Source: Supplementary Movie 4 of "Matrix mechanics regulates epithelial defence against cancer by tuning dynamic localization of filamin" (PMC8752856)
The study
The authors grow monolayers of normal MDCK (dog kidney epithelial) cells mixed with a few cells expressing the oncogene HRasV12, on gels of different stiffness. They test how matrix stiffness affects the removal of transformed cells by normal neighbours, and examine the actin-crosslinking protein filamin.

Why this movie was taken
It follows filamin in a living normal cell on stiff matrix; Supplementary Movie 3 is the soft-matrix counterpart. The normal cell transiently expresses filamin tagged with mEos2, which switches from green to red under 405 nm light, and touches at least one GFP-HRasV12 cell. A point about halfway between the cell-cell interface and the nucleus was stimulated with the 405 nm laser (the text mentions repeated cycles), then the cell was followed by confocal imaging for 180 s. The file has 180 frames, so probably about 1 s each; no clock is printed. Single panel in false colour, apparently brighter for more signal. Green and red channels were both recorded; which is shown is not stated, probably the photoconverted red form. The scale bar length is not stated for the movie (5 µm in the related figure).

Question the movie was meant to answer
How does the distribution of labelled filamin in the cell change, if at all, over the recording?

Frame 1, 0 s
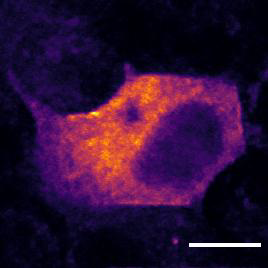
Filamin is a dimeric crosslinker that ties actin filaments into springy networks and links them to the membrane. It exchanges between a freely diffusing pool and an actin-bound pool, so where it accumulates depends on where the cell offers binding sites. In earlier work on MDCK sheets, normal cells gathered filamin at their border with RasV12 neighbours, as part of pushing them out (PMC6018119). Here the tagged pool is followed to ask whether, on stiff matrix, it moves to that border, stays put or goes elsewhere.

Labelled filamin already fills the cytoplasm of this normal cell instead of marking one small spot, as expected if converted molecules spread during repeated stimulation. The nucleus largely excludes it. Signal is strongest and patchy between the nucleus and the concave border, where an unlabelled neighbour, probably the HRasV12 cell, bulges in. A thin cortical line of filamin follows part of that border and peaks in one bright spot, probably a cortical actin cluster, but it is only modestly richer than the cytoplasm just inside it. Some of the perinuclear signal may simply reflect thicker cytoplasm, and no separate shell marks the nuclear surface.

A small filamin-poor hole, with under half the signal around it, lies between border and nucleus, near the expected stimulation site. It could be a vacuole or organelle, or a laser-altered spot; a soluble pool should refill the latter quickly.

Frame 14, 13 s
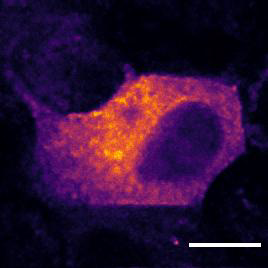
The cell is losing the filamin lining of its border with the transformed neighbour, while the cytoplasmic pool remixes locally. A thin, beaded cortical line persists along part of that border for the first several seconds, up to about a sixth richer than the cytoplasm inside it. By about 8 s it has faded to slightly below that level; after that only small spots flicker there. Cortical actin may be releasing filamin, or the thin cortex may be leaving the focal plane. Either way, no lasting enrichment starts at the border.

The filamin-poor hole keeps its place and fills fastest at first, from about half to about 70% of the surrounding level, with much of that gain in the first 5 s. If the laser bleached filamin there, this is recovery. Free diffusion should fill so small a spot within about a second or two, so the slower refill would suggest that part of the pool is held on actin and must unbind and be replaced. A vacuole shrinking or slipping out of the focal plane would look similar, and these frames cannot separate the two.

Small filamin clusters come and go in the cytoplasm, though a group beside the nucleus recurs from about 6 s, perhaps where filamin is retained on actin. The cytoplasm between nucleus and border remains the richest region.

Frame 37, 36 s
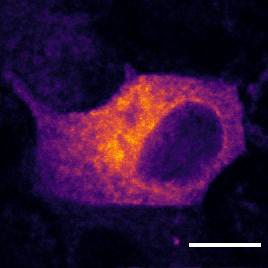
The filamin balance is tilting toward the nucleus and away from the cell edge, including the border with the probable HRasV12 neighbour. Filamin clusters beside the nucleus persist and merge into a broader patch from about 24 s. By 32-36 s a filamin-rich rim also follows the far and lower sides of the nucleus, rising on the far side from about the level of the nearby cytoplasm to about a fifth above it. Meanwhile the outlying cytoplasm fades gradually, by about a tenth, and the border loses its remaining bright cortical spots. One explanation is that freely exchanging filamin is being retained on perinuclear actin, which in other adherent cells is reinforced on stiff substrates.

A small focus drift or nuclear shape change could contribute, since the nuclear profile shrinks slightly as its outline sharpens. An extracellular speck also dims a little, so focus change or bleaching is plausible.

The filamin-poor hole fills little further after about 16 s, staying near three-quarters of the surrounding level. A fast phase followed by a slow one is what a mix of mobile and actin-held filamin would give around a bleached spot, but an organelle that excludes filamin would also persist, so the plateau does not decide between them.

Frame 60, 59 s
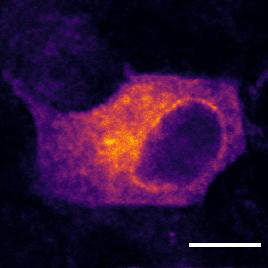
Filamin is now concentrating into a thin shell around the nucleus, while the border with the probable HRasV12 neighbour gains nothing lasting. The broad perinuclear rim narrows from about 48 s, and by 55-59 s it is a sharp, beaded line around much of the nucleus, about 40% above the cytoplasm beyond it on the far side. The cluster beside the nucleus persists, but its bright grains keep rearranging, and filamin nearer the border declines. A cortical spot there at 48-51 s is gone by 55 s.

Filamin is probably binding perinuclear actin, which in other cells couples to the nuclear envelope through LINC complexes. Capture from a diffusing pool would suffice; no directed transport is visible. A rim that rises as the cortex fades also resembles the calcium-triggered actin reset seen in MDCK and other cells, in which actin leaves the cortex for the perinuclear ER within seconds; laser wounding can trigger it (PMC5140269). The 405 nm pulses might therefore contribute, though neither actin nor calcium was imaged. Focus drift still competes, but the nuclear profile does not widen, so the section is not simply moving toward the nuclear equator.

The filamin-poor hole resumes filling, to about 85% of its surroundings by 48 s, and then stays near that level with flicker.

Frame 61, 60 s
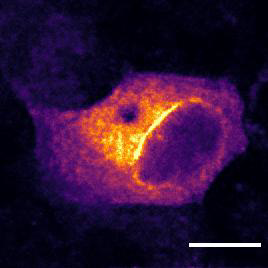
Filamin now stands out in a dense crescent along the side of the nucleus facing the probable HRasV12 cell, but the jump from 59 s is too abrupt to be continued gradual capture. Within one frame the cytoplasm between nucleus and border brightens, the cell's total signal rises by about a tenth, and the outlying cytoplasm gains almost nothing, with parts of it dimming. Most likely a new 405 nm cycle began here, perhaps after an unrecorded gap, adding converted filamin that has not yet spread evenly; the soft-matrix recording also steps up at 60 s.

Conversion is not the whole change. The nuclear profile shrinks, its interior brightens by nearly half, a small spot appears just inside its outline, and the border sits slightly farther toward the neighbour. The focal plane or the cell's shape has therefore shifted too, and part of the crescent's sudden appearance may come from that.

A deep, sharp filamin-poor hole is back about halfway between border and nucleus, where the laser was aimed. It is deeper than at 0 s and lies slightly farther from the border, although the border itself moved the other way. A re-aimed laser bleaching a spot fits this better than an organelle, so the slow refilling probably reflects partly actin-held filamin.

The crescent's thinness suggests filamin bound to perinuclear actin. The border gains no comparable band, so the enrichment is at the nucleus, not the interface.

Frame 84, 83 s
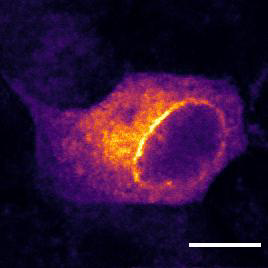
Filamin at the nuclear surface is being retained while the surrounding cytoplasmic pool thins out. The dense crescent facing the probable HRasV12 cell stays in place and loses only about 4% of its signal, and the rim on the far side keeps its level, while the cytoplasm beyond the nucleus and the outlying cytoplasm each lose about 9% and the border gains nothing. By 79-83 s filamin outlines more of the far side, but mainly because the cytoplasm around it has dimmed: the far rim itself does not brighten, so no arrival of freshly converted filamin there is detectable. Uniform bleaching would dim both pools equally, so the shell probably holds its filamin longer than the cytoplasm does, or is bleached filamin replaced there from the mobile pool. A small focus change could still sharpen the rim.

The filamin-poor hole fills again in place, from under half to about 70-75% of the surrounding level by 83 s, with slight flicker. Half of the deficit refills in roughly 15-20 s, close to the pace of the first refill. This repeat strengthens the bleached-spot reading, and its slowness again suggests that part of the cytoplasmic filamin is bound and exchanges over seconds to tens of seconds.

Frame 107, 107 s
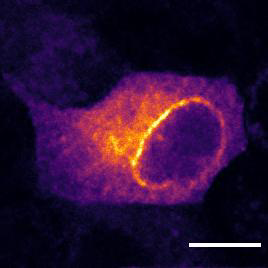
Filamin is sharpening its shell around the nucleus while the cytoplasmic pool evens out. At the nucleus's lower end, patchy filamin becomes a smoother arc by 95-103 s, and the far side strengthens slightly in absolute terms, but the lower far side stays diffuse, so the shell does not close. Filamin thins between nucleus and border by several per cent, while the outlying cytoplasm on the border side of the cell holds its level; the cytoplasm beyond the nucleus keeps dimming. Holding level while the cell as a whole fades fits converted filamin spreading outward on that side, although a small focus change could also smooth the rim.

The crescent facing the probable HRasV12 cell remains the densest part of the shell. If shell filamin exchanged rapidly among equal sites, this asymmetry should have relaxed by now; probably its filamin releases slowly, or perinuclear actin offers more sites there. A small spot just inside the nuclear outline stays put, perhaps marking an envelope fold.

The filamin-poor hole is almost refilled by 103-107 s, completing most of the second slow recovery. The cluster beside the nucleus shrinks to a small bright remnant, and the border still gains no band.

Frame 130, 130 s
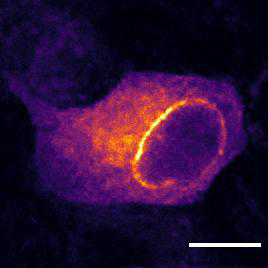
Filamin at the nuclear surface has largely settled into a steady, uneven distribution. The crescent facing the probable HRasV12 cell stays dense, with some grains shifting and others lasting for seconds, while the cytoplasm loses structure. The cluster beside the nucleus rearranges until about 119 s, then disperses by 126-130 s into a diffuse patch, so its actin probably held filamin less durably than the nuclear surface does. The border still gains no band.

The shell remains open: its lower far side is diffuse, and the arc at the lower end varies in length without closing. Filamin sites there may be sparse, or that part of the envelope may slope through the focal plane. The far side peaks at about 116-120 s and then slips back slightly, so it is not catching up with the crescent.

The outlying cytoplasm on the border side keeps its level, while other peripheral parts dim by a few per cent, as bleaching or slow exchange would give. The filamin-poor hole is filled to the level of its surroundings by about 120 s and stays so. There is no jump, fresh hole or brightening at 120 s, when the soft-matrix recording steps up again, so the crescent persists here without visible fresh conversion.

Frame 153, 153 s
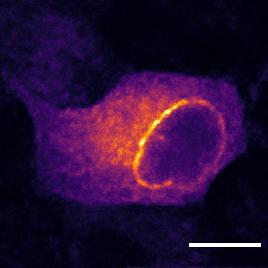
Filamin is being held at the nuclear surface while the cell as a whole slowly fades. The crescent facing the probable HRasV12 cell loses only about 3% of its signal, less than the 6% lost by the whole cell, so it shows no net release relative to the rest. Within it the long bright stretch breaks into separate beads, and its lower part dims a little after about 141 s; local unbinding and rebinding would do this, although detection noise adds to it. Meanwhile the arc around the nucleus's lower end stays bright and becomes a thinner, unbroken line, and the far side fades about as much as the cell does. Filamin is therefore being neither drained from the crescent nor visibly redistributed around the shell, and a slight focus change could account for the sharper arc.

The arc now ends repeatedly at the same inward-curling tip, so its end is probably fixed by an envelope notch or by local actin attachment. The spot just inside the nuclear outline also persists, in keeping with a fold.

The diffuse patch beside the nucleus thins unevenly with flickering grains, so cytoplasmic filamin still looks less durably held. The border gains no band, and nothing resembles the 60 s jump.

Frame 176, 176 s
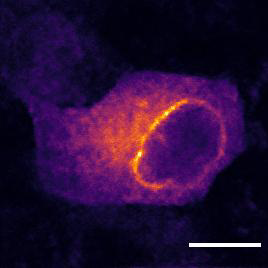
Filamin keeps its uneven pattern, but the crescent has begun to lose it faster than the rest of the cell. The nuclear surface facing the probable HRasV12 cell is still the densest site, with a weaker far side and no band at the shared border. From about 165 s, however, the crescent's height above its surroundings falls, by almost a fifth over the interval, while the whole cell and the far side fade by about 7% and the cytoplasm just outside the crescent by less. The crescent does not become wider, so simple blurring is unlikely; net unbinding, or loss of perinuclear actin, is a better guess, though a small change of plane remains possible.

Bright beads in the crescent change strength between frames, but part of the pattern lasts ten seconds or more, which suggests filamin held at or rebinding to a stable set of sites.

The arc around the nucleus's lower end dims by 157-161 s and only partly recovers. Its inward-curling tip also blurs and returns, as expected if a sloping or folded envelope moves slightly through the focal plane. A shallow kink in the crescent is clearer at 172-176 s, perhaps from a slight change in nuclear shape or plane.

Cytoplasmic grains at 165 and 172 s do not last. The border-facing cytoplasm remains richer than the outlying cytoplasm, so filamin is densest at the nuclear surface but far from confined to it.

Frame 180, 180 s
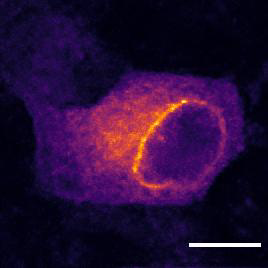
Filamin ends the recording densest at the nuclear surface, with no band at the border with the probable HRasV12 neighbour. Most of the labelled filamin is nevertheless still in the cytoplasm: roughly two-thirds of the signal in this plane lies beyond the shell, and the shell's excess over its surroundings is only about a twentieth. Beads within the crescent still exchange prominence: the strongest lower bead lasts until 178 s, then blends into a more even line, while a cytoplasmic grain near the crescent disappears within 1-2 s. The crescent's shallow kink also straightens by 179-180 s, so it is not a fixed fold; a slight change in nuclear shape or focal plane fits better. The inner spot persists.

Overall, the movie supports local perinuclear retention, probably on actin coupled to the nuclear envelope. It does not show how the crescent first formed, because that came with the abrupt 60 s jump. If perinuclear actin competes for filamin on stiff matrix, less may be available at the interface to help expel the transformed cell, but this movie shows no extrusion and cannot test that.

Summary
Filamin crosslinks actin and exchanges between diffusing and actin-bound pools, so it gathers wherever binding sites hold it. At 0 s the labelled pool fills the cytoplasm of the normal cell, richest between the nucleus and the border with the probable HRasV12 neighbour. A thin cortical line along part of that border fades by about 8 s. The rim of the nucleus then gains filamin while cell edges dim, and by 55-59 s a thin, beaded shell stands about 40% above the cytoplasm on the far side. At 60 s a dense crescent appears abruptly on the nuclear side facing the neighbour, probably with a new conversion cycle, along with a shift in focal plane or cell shape. Until about 160 s the crescent holds while the cytoplasm fades; in the last 15-20 s it loses filamin faster than the rest of the cell. No border band forms. Perinuclear actin, perhaps coupled to the nuclear envelope, probably retains filamin, but actin was not imaged.

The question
The distribution of labelled filamin shifts: it leaves the border cortex and becomes densest at the nuclear surface, especially the side facing the probable HRasV12 cell. The amount involved is small; about two-thirds of the signal in the plane is still cytoplasm outside the shell at 180 s. The movie answers this partly. The contrast between 0 s and 59 s shows the gradual shift, and the crescent from 60 to 180 s shows retention. How the crescent formed is unclear: it appears in one frame, in which the nuclear profile shrinks and the cell border also moves slightly toward the neighbour, so a gap or plane change is involved. No directed transport is visible. The soft-matrix recording shows filamin staying in a cortical band, with steps at 60 and 120 s and no perinuclear shell. That fits an effect of stiffness, but one cell of each cannot establish it, nor any effect on extrusion.

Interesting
The filamin shell stays lopsided for two minutes. Filamin may release slowly near where it was converted, or perinuclear actin may offer more sites facing the neighbour. The asymmetry is clear, its cause is not. Converting filamin on the opposite side, with an actin marker and bleaching of the crescent, would separate these.

The filamin-poor hole midway between border and nucleus appears at 0 s and again, deeper and slightly displaced, at 60 s, and refills each time with a half-time of roughly 13-20 s. A re-aimed laser bleaching part of the pool fits best, so part of the cytoplasmic filamin may be actin-bound. Moderate confidence: the soft-matrix cell shows no such hole after its own steps. Moving the laser and comparing recovery of actin-binding-deficient filamin would test it.

In the first minute the cortex loses filamin as the nuclear rim gains it. Calcium influx moves actin in this direction in MDCK and other cells, and laser wounding can trigger it (PMC5140269), so the stimulation itself might drive part of the shift. Low confidence, since focus drift could mimic it and the soft-matrix cell shows no rim. Imaging calcium and actin while varying the 405 nm dose, with and without the formin INF2, would test it.

